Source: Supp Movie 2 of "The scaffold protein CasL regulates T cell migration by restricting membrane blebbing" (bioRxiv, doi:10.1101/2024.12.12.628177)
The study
The authors ask what the signalling scaffold protein CasL (also called HEF1 or NEDD9) does in primary mouse CD4+ T cells that crawl on surfaces coated with integrin ligands. They compare wild-type cells with cells lacking CasL, made by CRISPR or taken from germline knockout mice.

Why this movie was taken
It is the high-magnification, high-time-resolution view of a germline knockout (CasL-/-) CD4+ T cell, activated in culture and placed on glass coated with ICAM-1, the ligand of the integrin LFA-1. No drug is listed for this movie. A companion movie shows a wild-type cell under the same conditions. Single greyscale panel that looks like transmitted light, with no fluorescent marker listed; 63x objective, 1 s between frames, 61 frames, 1 min in total. The printed clock runs from 00:00 to 01:00 and is read as minutes:seconds, although it is labelled "s". Scale bar 10 µm.

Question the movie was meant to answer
How do the shape and the edge of a T cell without CasL behave over time on ICAM-1?

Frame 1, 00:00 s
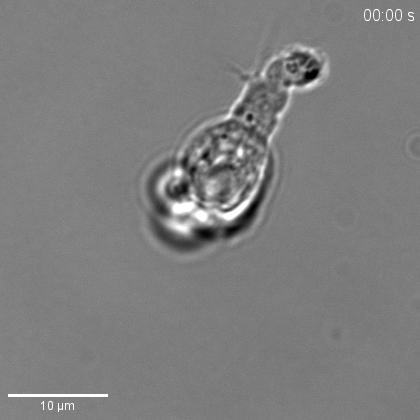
This is an activated CD4+ T cell, whose LFA-1 integrin binds ICAM-1 on the glass. In migrating T cells generally, Rac- and Arp2/3-driven actin assembly spreads a thin lamellipodium at the front, LFA-1 couples actin flow to the surface for traction, and myosin II contracts the rear into a uropod. CasL is a scaffold phosphorylated downstream of integrins, and it links them through Crk-family adaptors to regulators of Rac and Rap1. Removing it tests whether adhesion still instructs the edge to make a flat, stable front or whether the cell protrudes another way.

This knockout cell is already elongated and polarised, about 25 µm long. A broad body, packed with organelles and probably the nucleus, narrows to a neck that ends in a dark, granular knob. The fine fibres beside the neck resemble retraction fibres, so I guess that this end is the uropod, though the knob could be attached debris. The opposite end carries thick, rounded lobes with strong out-of-focus contrast, so they probably bulge above the glass. They could be blebs, where pressure pushes out membrane, or lifted, folded lamellipodia. One frame cannot separate these, nor show the direction of travel; edge speed and shape changes will.

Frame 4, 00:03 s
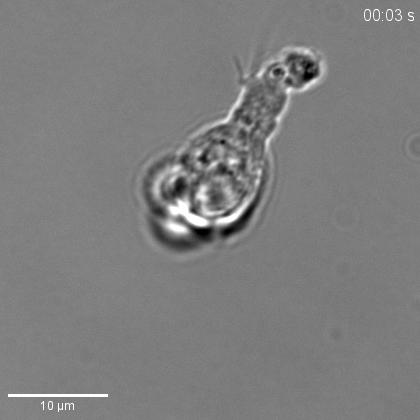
The cell is pushing its contents toward the lobed end while the outline there barely moves, which fits cytoplasm being driven forward by rear contraction, probably myosin II. The dark granules at the base of the neck slip about 0.5 µm toward the body, and a rounded structure in the body, about 4 µm wide and possibly part of the nucleus, presses almost 1 µm closer to the lobes. This supports the lobed end as the front, though the cell has hardly advanced.

At the other end, a vesicle leaves the knob and enters the adjoining neck, covering roughly 1.5 µm in 3 s. That makes the knob more likely a continuous part of the cell, a uropod, than debris. Bulk flow or motor transport could carry the vesicle. One fine fibre beside the neck swings about its base, so its tip is free; it is not a taut, anchored retraction fibre.

The lobes keep their rounded form, with no fast bleb inflation or flat lamellipodium yet.

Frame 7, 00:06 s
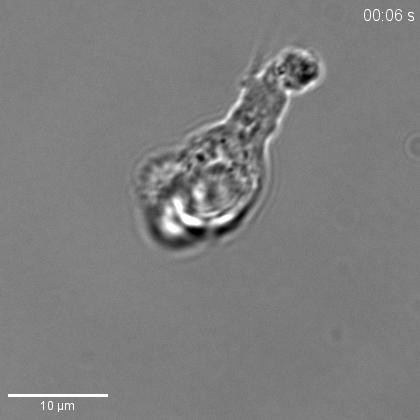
The cell is remodelling one side of its front. The flank lobe nearest the neck was a smooth, high-contrast dome, but over these 3 s it loses its sharp rim, becomes finely granular and edges outward by roughly 0.5 µm. I think it is settling toward the glass while cytoplasm enters it. In other cells, a bleb starts smooth and organelle-free, then fills and rebuilds an actin cortex, so that sequence would fit. A ruffling, actin-driven fold coming into focus would look similar, and I see neither an inflation burst nor a thin, flat lamellipodium. The neighbouring lobe at the tip stays thick and strongly contrasted, so the two parts of the front are not acting together.

The possible nucleus makes no clear further advance, and the knob stays put, so the forward push has paused. The vesicle stalls at the neck–knob junction, then fades, probably leaving focus, which weakens the case for steady forward flow there.

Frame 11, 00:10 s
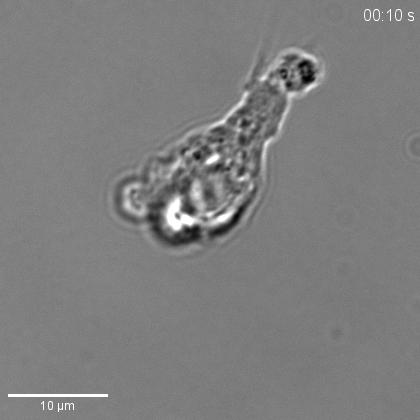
The cell now puts out a new, bleb-like protrusion at the junction between the flank and tip lobes. By 00:08 a small bump appears there; by 00:09 it is a smooth, round bulge, and by 00:10 it is about 3 µm wide and more broadly joined to the cell, with the local edge nearly 3 µm farther out than at 00:07. Almost all of this growth takes 2 s, much faster than typical actin-driven lamellipodial advance. Its rounded form fits membrane inflated by cytoplasmic pressure where the cortex has detached or weakened. A curled ruffle remains possible, since actin is unlabelled.

The adjacent flank lobe shrinks inward by roughly 1 µm as the bulge grows, so contracting cortex there may be squeezing cytoplasm into it. This argues against my earlier idea that the flank lobe was settling and spreading. The knob and possible nucleus hardly move, so this is local edge expansion without clear translocation of the cell. Texture inside the bulge by 00:10 may mark cytoplasm entering or early cortex rebuilding.

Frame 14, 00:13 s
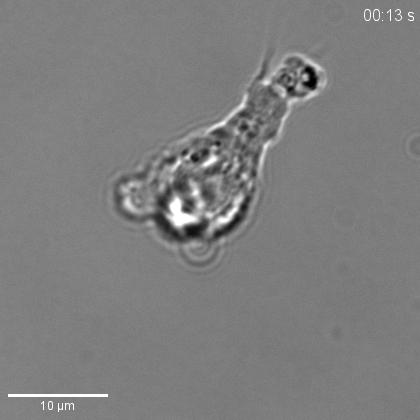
The front fires a second bleb-like protrusion while the first one stalls. The new bulge comes from the notch on the far side of the tip lobe, where only a tiny nub shows at 00:12; by 00:13 it is a smooth dome about 3 µm wide, reaching roughly 2 µm outward. That speed in one second, with a rounded outline and pale, organelle-poor interior, favours pressure-driven inflation over actin polymerisation pushing a lamellipodium. The notch is probably a spot where the membrane is weakly tied to its cortex.

The first bulge holds its outer edge, but its base broadens and granular texture fills it, as expected if cytoplasm enters and a new cortex stops growth. It has not retracted.

The knob also shifts about 0.6 µm, but only about half of that is toward the body and the rest is across the cell axis; the tip lobe draws in slightly. Contraction there, probably by myosin II, could supply the pressure, though so small and oblique a shift, and the timing alone, do not prove it.

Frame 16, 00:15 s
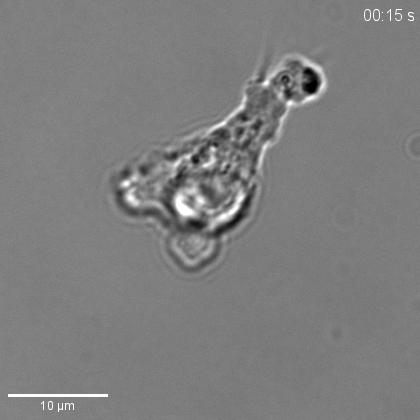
The cell is converting both blebs from fast inflation to slower consolidation. The second one, which had jumped about 2 µm in a second, now gains only about 0.5 µm outward in 2 s, while its base widens to roughly 5 µm. Its smooth dome turns angular with a firmer rim and textured interior by 00:15. A pressurised membrane alone should stay round, so a cortex is probably re-forming unevenly or the membrane is catching on ICAM-1; neither is labelled.

The first bleb is being absorbed into the body: its outer edge holds, but the gap along its flank fills and dark granules now lie near its tip, so cytoplasm and organelles have moved in. The cell thus keeps this expansion rather than retracting it.

The tip lobe between them draws in by up to 1 µm and loses contrast, consistent with its volume feeding the blebs. The knob stays put, so rear contraction is not visibly driving this step.

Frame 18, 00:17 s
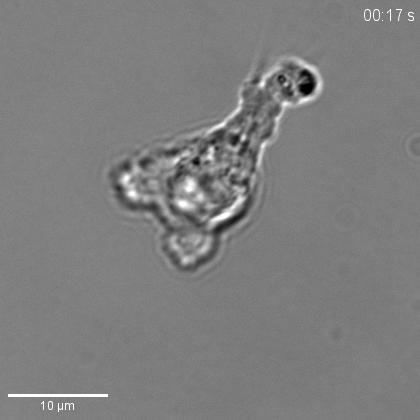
The cell is opening the second bleb into its body, making it part of the front. At 00:15 a dark, sharp rim of the tip lobe still crossed the bleb's base. By 00:17 that boundary has faded there, and the adjoining bright crescent has broken into granular patches. The old cortex under the bleb is probably being dismantled, although the tip lobe may partly have flattened or left focus. The bleb's tip gains almost no distance, while its outer rim darkens and becomes irregular, consistent with a new cortex forming.

The rear now follows slightly: the knob moves about 0.5 µm toward the body, and one neck granule travels nearly 1 µm the same way. Myosin-driven contraction could move both, but the front and neck also shift sideways by about 0.4 µm, so some of this is whole-cell motion on weak or flexible attachments. The first bleb keeps its reach, while its underside draws in about 0.5 µm. No new bleb or flat lamellipodium appears.

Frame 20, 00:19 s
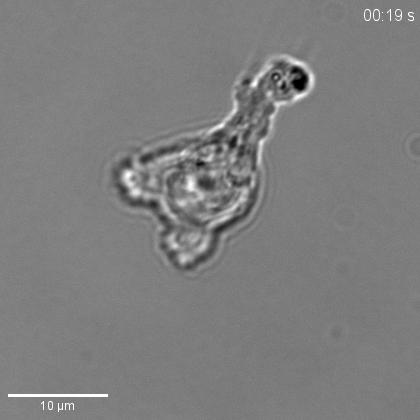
The cell pauses its protrusions while its weakly held rear swings. The knob shifts about 0.8 µm, but mostly across the cell axis and only about 0.3 µm toward the body. The upper neck moves with it, while the front stays nearly in place. This looks more like a loosely attached uropod pivoting than being hauled forward, which weakens my earlier reading of rear contraction from small knob shifts.

Inside the body, a rounded compartment 8–9 µm wide now shows a continuous outline and a dark central spot. This is probably the nucleus with a nucleolus, sitting just behind the second bleb's base. The bright patches over it and the crescent beside it fade, so the cell may be flattening or settling there, although a small focus change would look similar.

The second bleb holds its reach, as expected if a rebuilt cortex restrains it. The first draws in by roughly 0.4 µm and its neck-side margin smooths, consistent with mild cortical tension. No flat lamellipodium appears.

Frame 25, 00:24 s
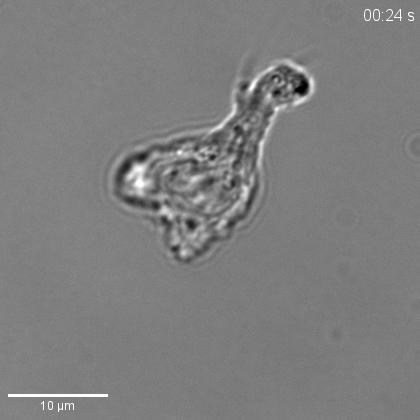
The cell is switching its dominant front protrusion from the second bleb back to the first. Between 00:21 and 00:22 the first bleb's neck-side shoulder fills out, and by 00:24 the lobe is a smooth dome over 5 µm wide, with stronger contrast that suggests thickening. Its tip gains almost no distance, so this is re-inflation or swelling rather than advance. The abruptness fits cytoplasm pushing against a softened cortex, though a lifting actin-rich fold is possible.

The second bleb meanwhile shrinks inward by roughly 0.8 µm, its edge crumples and a dark granule appears near its base. A contracting actomyosin cortex would wrinkle it this way, and the expelled cytoplasm could help feed the first bleb. This revises my view that the cell was keeping the second bleb as a stable front.

The probable nucleus loses its central spot and shows folded contours, from deformation, rotation or refocusing. The knob shifts only about 0.5 µm toward the body, so edge turnover still yields little travel.

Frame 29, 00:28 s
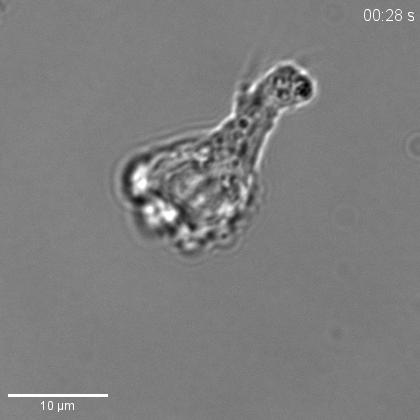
The cell fires a third bleb-like protrusion, from the notch between the first two, where the tip lobe had drawn in. At 00:25 only a bright spot and a faint bump mark the site; by 00:26 a lobe stands out, and it ends about 4 µm wide, with the local edge roughly 2 µm farther out. It then slows, the same burst-and-stall seen before, which favours pressure-driven inflation, although an unlabelled, curled actin ruffle could look similar. The dark band at its base may be the old cortex left behind, or simply a fold where lobes overlap. Its strong contrast suggests it bulges above the glass.

Both neighbours retreat: the first bleb by up to 1 µm, the second by about 0.6 µm as its crumpled tip broadens. Contracting cortex there probably supplies the volume, so my idea that the first bleb was becoming dominant was premature.

The knob does not approach the body, and a dark neck granule drifts rearward by about 0.7 µm, so rear squeezing is not visibly feeding this bleb.

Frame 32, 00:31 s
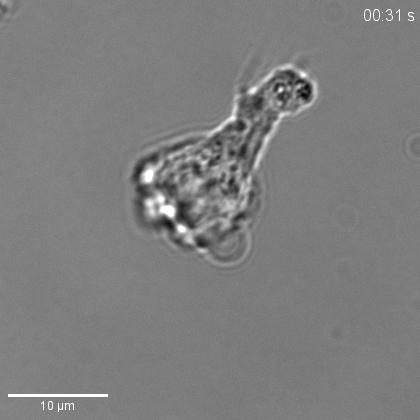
The cell fires a fourth protrusion, the clearest bleb so far, from the crumpled margin of the second bleb. It starts as a low, smooth swelling, already about 1 µm proud of that margin at 00:28; by 00:29 it is a smooth, round dome about 4 µm wide whose edge has gained roughly 2 µm in 2 s. It gains about 0.4 µm more by 00:30, then stops. Its pale, organelle-free interior and near-circular rim fit pressure-inflated membrane much better than a curled actin ruffle. A dark band at its base probably marks the old cortex, which still holds organelles back. That band looks patchier by 00:31, so it may be starting to break down.

The first bleb meanwhile draws in by about 1 µm, and the third by about 0.5 µm. Their contraction could supply pressure and volume, although most of the first bleb's retreat follows the burst. The knob shifts about 0.4 µm toward the body, too little to show rear-driven flow. Front activity has moved again, with no stable, flat lamellipodium.

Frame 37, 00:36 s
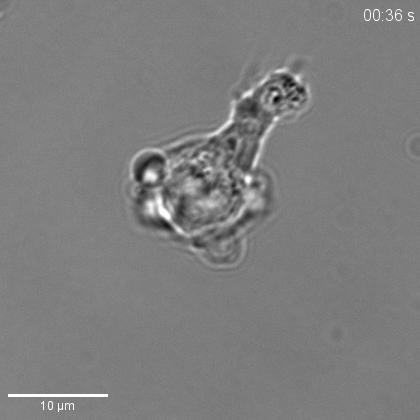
The cell now fires two more protrusions on opposite flanks, so blebbing is not confined to one leading site. On the flank just ahead of the neck, a bump appears by 00:32 and the edge stands roughly 2 µm out within another second. It then broadens along the body to 4–5 µm with no further advance. On the other flank, a nearly spherical bleb about 3.5 µm wide appears between 00:35 and 00:36. Its lens-like contrast suggests that it bulges above the glass, and inflation this fast strongly favours pressure over actin polymerisation.

The fourth bleb holds its reach but narrows slightly and gains internal contours, consistent with cytoplasm entry and cortex rebuilding.

The rear also contributes more clearly: the knob moves about 0.6 µm toward the body, while a neck granule travels about 2 µm the same way. Outpacing the knob suggests forward cytoplasmic flow, probably from myosin-driven squeezing, so my earlier doubt about rear feeding applies less here. The front still gains little ground.

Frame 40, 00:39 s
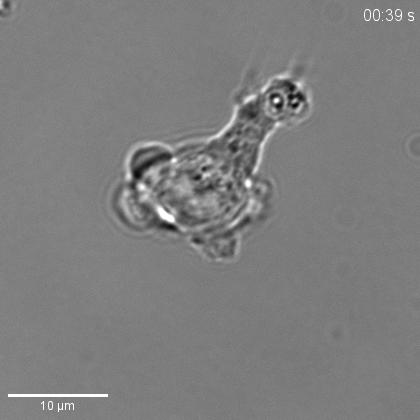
The cell fires another bleb directly beside the spherical one, while the spherical one opens into the body. At 00:37 the adjoining flank still carries a compact lobe; by 00:38 a rounded dome stands out there, its edge roughly 1.5 µm farther, and it gains only a little more by 00:39. The same burst and stall again favours pressure-driven inflation, perhaps because the neighbouring cortex was already weakened.

The spherical bleb widens to about 4.5 µm. Its inner boundary breaks up and granular material fills its base from 00:37, leaving a clear outer cap, as expected when cytoplasm enters but organelles have not reached the tip.

The bleb at the leading tip, probably the fourth, retracts by about 0.8 µm and turns angular and granular, consistent with a rebuilt, contracting cortex. Its volume could help feed the flank. The knob moves about 0.7 µm toward the body, yet the dark neck granule barely shifts, so my earlier case for forward flow is not strengthened. Protrusion is sideways, giving little forward progress.

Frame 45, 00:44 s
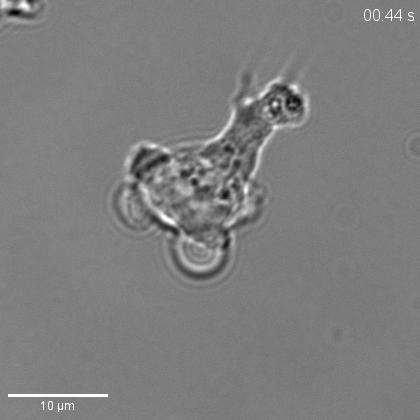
The cell brings pressure-driven protrusion back to its leading tip, bursting from beside the tip bleb it had just been contracting. That bleb crumples and draws in by roughly 0.6 µm until 00:42. By 00:43 a smooth, nearly spherical dome stands over its side, with the tip edge about 1.5 µm farther out. It gains slightly more by 00:44, ending 4–5 µm wide. Its concentric lens-like contrast suggests that it bulges above the glass, and an actin-driven lamellipodium would not normally grow this fast or this round.

Body contents surge with it: granules rearrange, several neck granules shift toward the body, and the arc-like boundary behind the tip breaks up as granular material reaches the bleb's base. Cytoplasm is therefore probably flowing forward, which again supports rear or body contraction as a pressure source.

The spherical flank bleb turns angular, and the bleb ahead of the neck shrinks by almost 1 µm, as contracting, rebuilt cortex would. The knob follows by only about 0.5 µm, so travel remains small.

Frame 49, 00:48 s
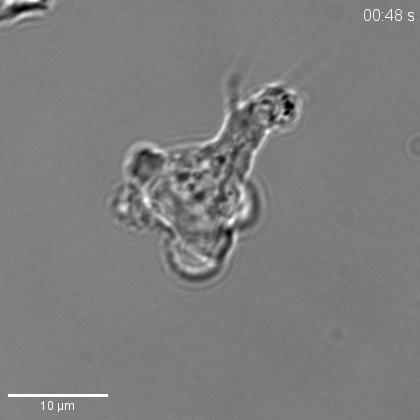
The cell starts no clear new bleb in these 4 s; it fills the tip bleb it just inflated and reworks the older ones. The tip bleb gains hardly any reach, as expected once an actin cortex re-forms. Granular cytoplasm moves about 2 µm into it, but only along one side, leaving a clear cap on the other. The old cortex at its base is therefore probably opening unevenly, although an overlapping fold could look similar.

The bleb just ahead of the neck draws in by about 0.7 µm while smoothing into a high-contrast dome, so cortical tension is probably rounding it up. On the opposite flank, the lower lobe loses its smooth rim and crumples, while its angular neighbour becomes rounder. Each bleb is thus following its own cycle.

A granule in the lower neck moves steadily about 1.3 µm into the body, while the knob comes only about 0.6 µm closer. That again fits forward cytoplasmic flow, perhaps squeezed by myosin II, but the front still gains little ground.

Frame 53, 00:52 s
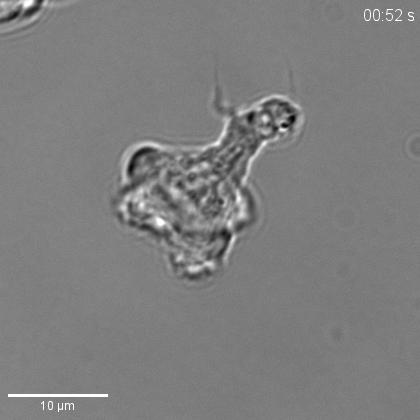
The cell starts no new bleb, but absorbs old ones into its body while the tip bleb contracts. On the flank away from the neck-side bleb, the bright boundary at the base of the crumpled lobe breaks up between 00:49 and 00:51, and granular texture becomes continuous across it. This fits old cortex being dismantled as cytoplasm enters, although a slight refocusing could exaggerate the fading. The rounder lobe above it broadens into the body, losing its constricted base with little added reach.

The tip bleb keeps most of its reach, but its smooth rim crumples and it narrows by roughly 1 µm, consistent with a rebuilt actomyosin cortex tightening. The bleb just ahead of the neck draws in by about 0.5 µm.

The knob advances about 1 µm while the front holds, so the cell shortens, probably by myosin-driven rear contraction. Fibres beside the neck and knob bend and swing as the rear moves, again suggesting they are not taut anchors.

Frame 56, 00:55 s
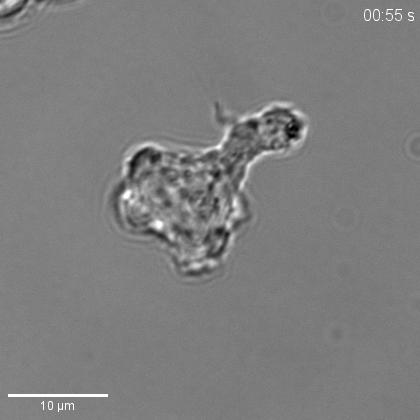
The cell is recycling its existing blebs, and the crumpled flank lobe re-expands: its jagged margin smooths from 00:53 and by 00:55 is a rounded dome, with the lower edge roughly 0.5 µm farther out. Having lost the boundary at its base, the lobe probably lies open to body pressure, so cytoplasm can stretch its wrinkled cortex smooth again. This is slower than the earlier bursts, so an unlabelled actin-driven fold is also possible.

The other blebs shrink and could help supply that volume. The tip bleb and the one just ahead of the neck each draw in by about 0.5 µm, and the rounder flank lobe turns angular as a dark granule appears near its rim. The arc behind the tip bleb breaks into patches, consistent with old cortex being dismantled.

The knob shifts nearly 1 µm, but mostly across the cell axis, bending the neck. That again suggests a loosely held uropod pivoting rather than rear-driven advance.

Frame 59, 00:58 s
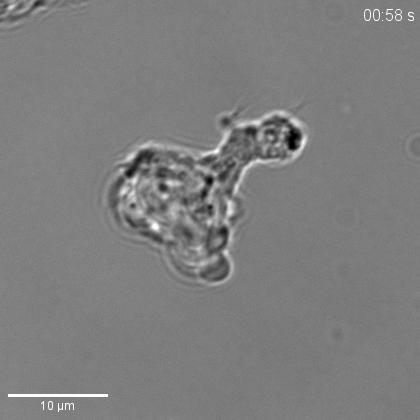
The cell restarts blebbing at its leading tip, in two steps. First the crumpled margin of the tip bleb is stretched smooth by 00:57 into a rounded dome, with little gain in reach. Then, between 00:57 and 00:58, a new, nearly round bleb about 3 µm wide bursts from that dome's neck-side corner, moving the local edge roughly 1.3–1.5 µm out. The cortex there probably gave way as pressure rose; its smooth, organelle-poor interior and this speed again argue against actin polymerisation alone.

The bleb just ahead of the neck shrinks by about 0.7 µm and could supply some volume. The re-expanded flank lobe keeps bulging slightly, and a granule now lies inside it, which supports its being open to the body. The probable nucleus again shows a rounded outline and dark spot, perhaps through refocusing.

The knob shifts about 1 µm, partly toward the body and partly sideways, so rear contraction may contribute. There is still no stable, flat lamellipodium.

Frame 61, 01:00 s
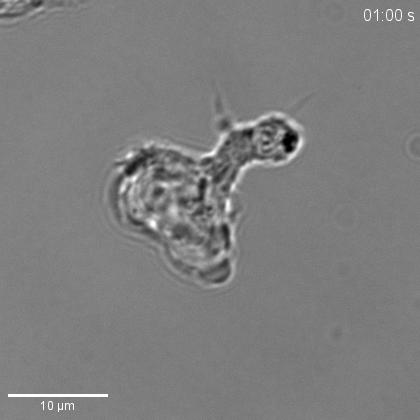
The cell moves its newest tip bleb from inflation to consolidation. The bleb gains only about 0.3 µm in reach while its near-circular outline turns squarer, its constricted base widens and the notch toward the neck fills. The ring-like boundary beside it also opens, consistent with a new cortex restraining the tip while old cortex is dismantled, although refocusing could exaggerate the fading. The bleb just ahead of the neck shrinks to a small remnant.

A dark granule at the neck's base moves almost 1 µm into the body while the knob approaches by about 0.3 µm, again fitting forward flow, probably from rear contraction. The fibre beside the neck swings freely, so it is no anchor.

Over the minute, this CasL-deficient cell repeatedly burst, stalled and resorbed blebs at shifting sites, with no sustained flat lamellipodium. Its rear moved about 7 µm and its body 4–5 µm, but its leading edge gained less than 3 µm, so blebbing brought little advance at the front. Perhaps without CasL, LFA-1 poorly directs Rac-driven spreading, but neither adhesion nor actin is labelled here.

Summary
In migrating T cells generally, LFA-1 couples actin-driven front spreading to ICAM-1 while myosin II contracts the rear. This CasL-deficient cell kept a front–rear axis but protruded mainly through rounded bursts that resemble blebs: probably, pressure pushes out membrane where the cortex is weak, then a new cortex halts it. I count about nine bursts, near 00:09, 00:13, 00:26, 00:29, 00:33, 00:36, 00:38, 00:43 and 00:58. Most gained about 1.3–2.7 µm within 1–2 s, then stalled. Some filled with granules and merged with the body (00:15–00:17, 00:49–00:51); others crumpled and shrank (00:24, 00:42), sometimes as neighbours expanded.

The knob, probably the uropod, moved about 7 µm, roughly 5 µm of it after 00:28. The body moved 4–5 µm, whereas the leading edge gained only about 1.5–2.7 µm. The cell therefore shortened from about 25 to 21–22 µm and its neck bent, which fits rear contraction plus pivoting on weak attachments.

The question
Without CasL, this cell's edge is unstable: rounded protrusions inflate, stall, then merge or retract, while the active site moves between the leading tip and both flanks. No sustained flat lamellipodium forms, yet the cell stays polarised and shifts by several micrometres. In the companion wild-type movie, one cell instead spreads a broad, thin, flat front and its body travels about 20 µm in the same minute.

The movie answers the descriptive question clearly for this one cell. Burst and stall show best at 00:12–00:15, 00:27–00:31, 00:35–00:39, 00:42–00:44 and 00:57–01:00; crumpling shows at 00:28 and 00:48. It answers only partly whether these are true blebs, because actin, membrane and myosin are unlabelled here; the study reports that in LifeAct-GFP knockout cells such domes start without F-actin. The wild-type contrast fits a role for CasL, as does its need for F-actin-rich lamellipodia in KG-1a cells (PMC13741953), but one cell per condition cannot prove it. In that line, losing LFA-1 signalling molecules including CasL did not significantly raise blebbing without flow, so the link may depend on cell type.

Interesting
1. The rear never clearly blebs. The knob and upper neck stay free of bursts while the body blebs on several sides. Stronger membrane–cortex attachment there could explain it: ERM proteins gather at the leukocyte rear and are thought to hinder protrusion away from the front (PMC7073024). The pattern is fairly certain; the cause is a guess. Image phospho-ERM and membrane, and alter ezrin activity.

2. New blebs often start at notches or beside older blebs (00:13, 00:26, 00:38, 00:58). In Dictyostelium, blebs prefer concave edges, where membrane tension helps pull membrane off the cortex (PMC5532237); recently remodelled cortex may also be weak. I am moderately sure of the pattern, from one cell. Map birth sites against edge curvature and chance with LifeAct and a membrane dye, then ablate cortex locally.

3. Contractility may power the blebs. The rear outpaces the front, and neck granules sometimes move toward the body (00:36, 00:44, 00:48), though pivoting and the stalled granule at 00:39 leave rear squeezing uncertain. In the companion movie of a knockout cell given the ROCK inhibitor Y-27632, the front is flat and the cell travels far without obvious round bursts, which supports ROCK-driven tension as a cause and suggests that a flat front can still form without CasL. That is again one cell. Track granules and myosin light chain together, titrate ROCK or myosin inhibition, and use interference reflection or traction imaging to test whether the front or the uropod is weakly attached.

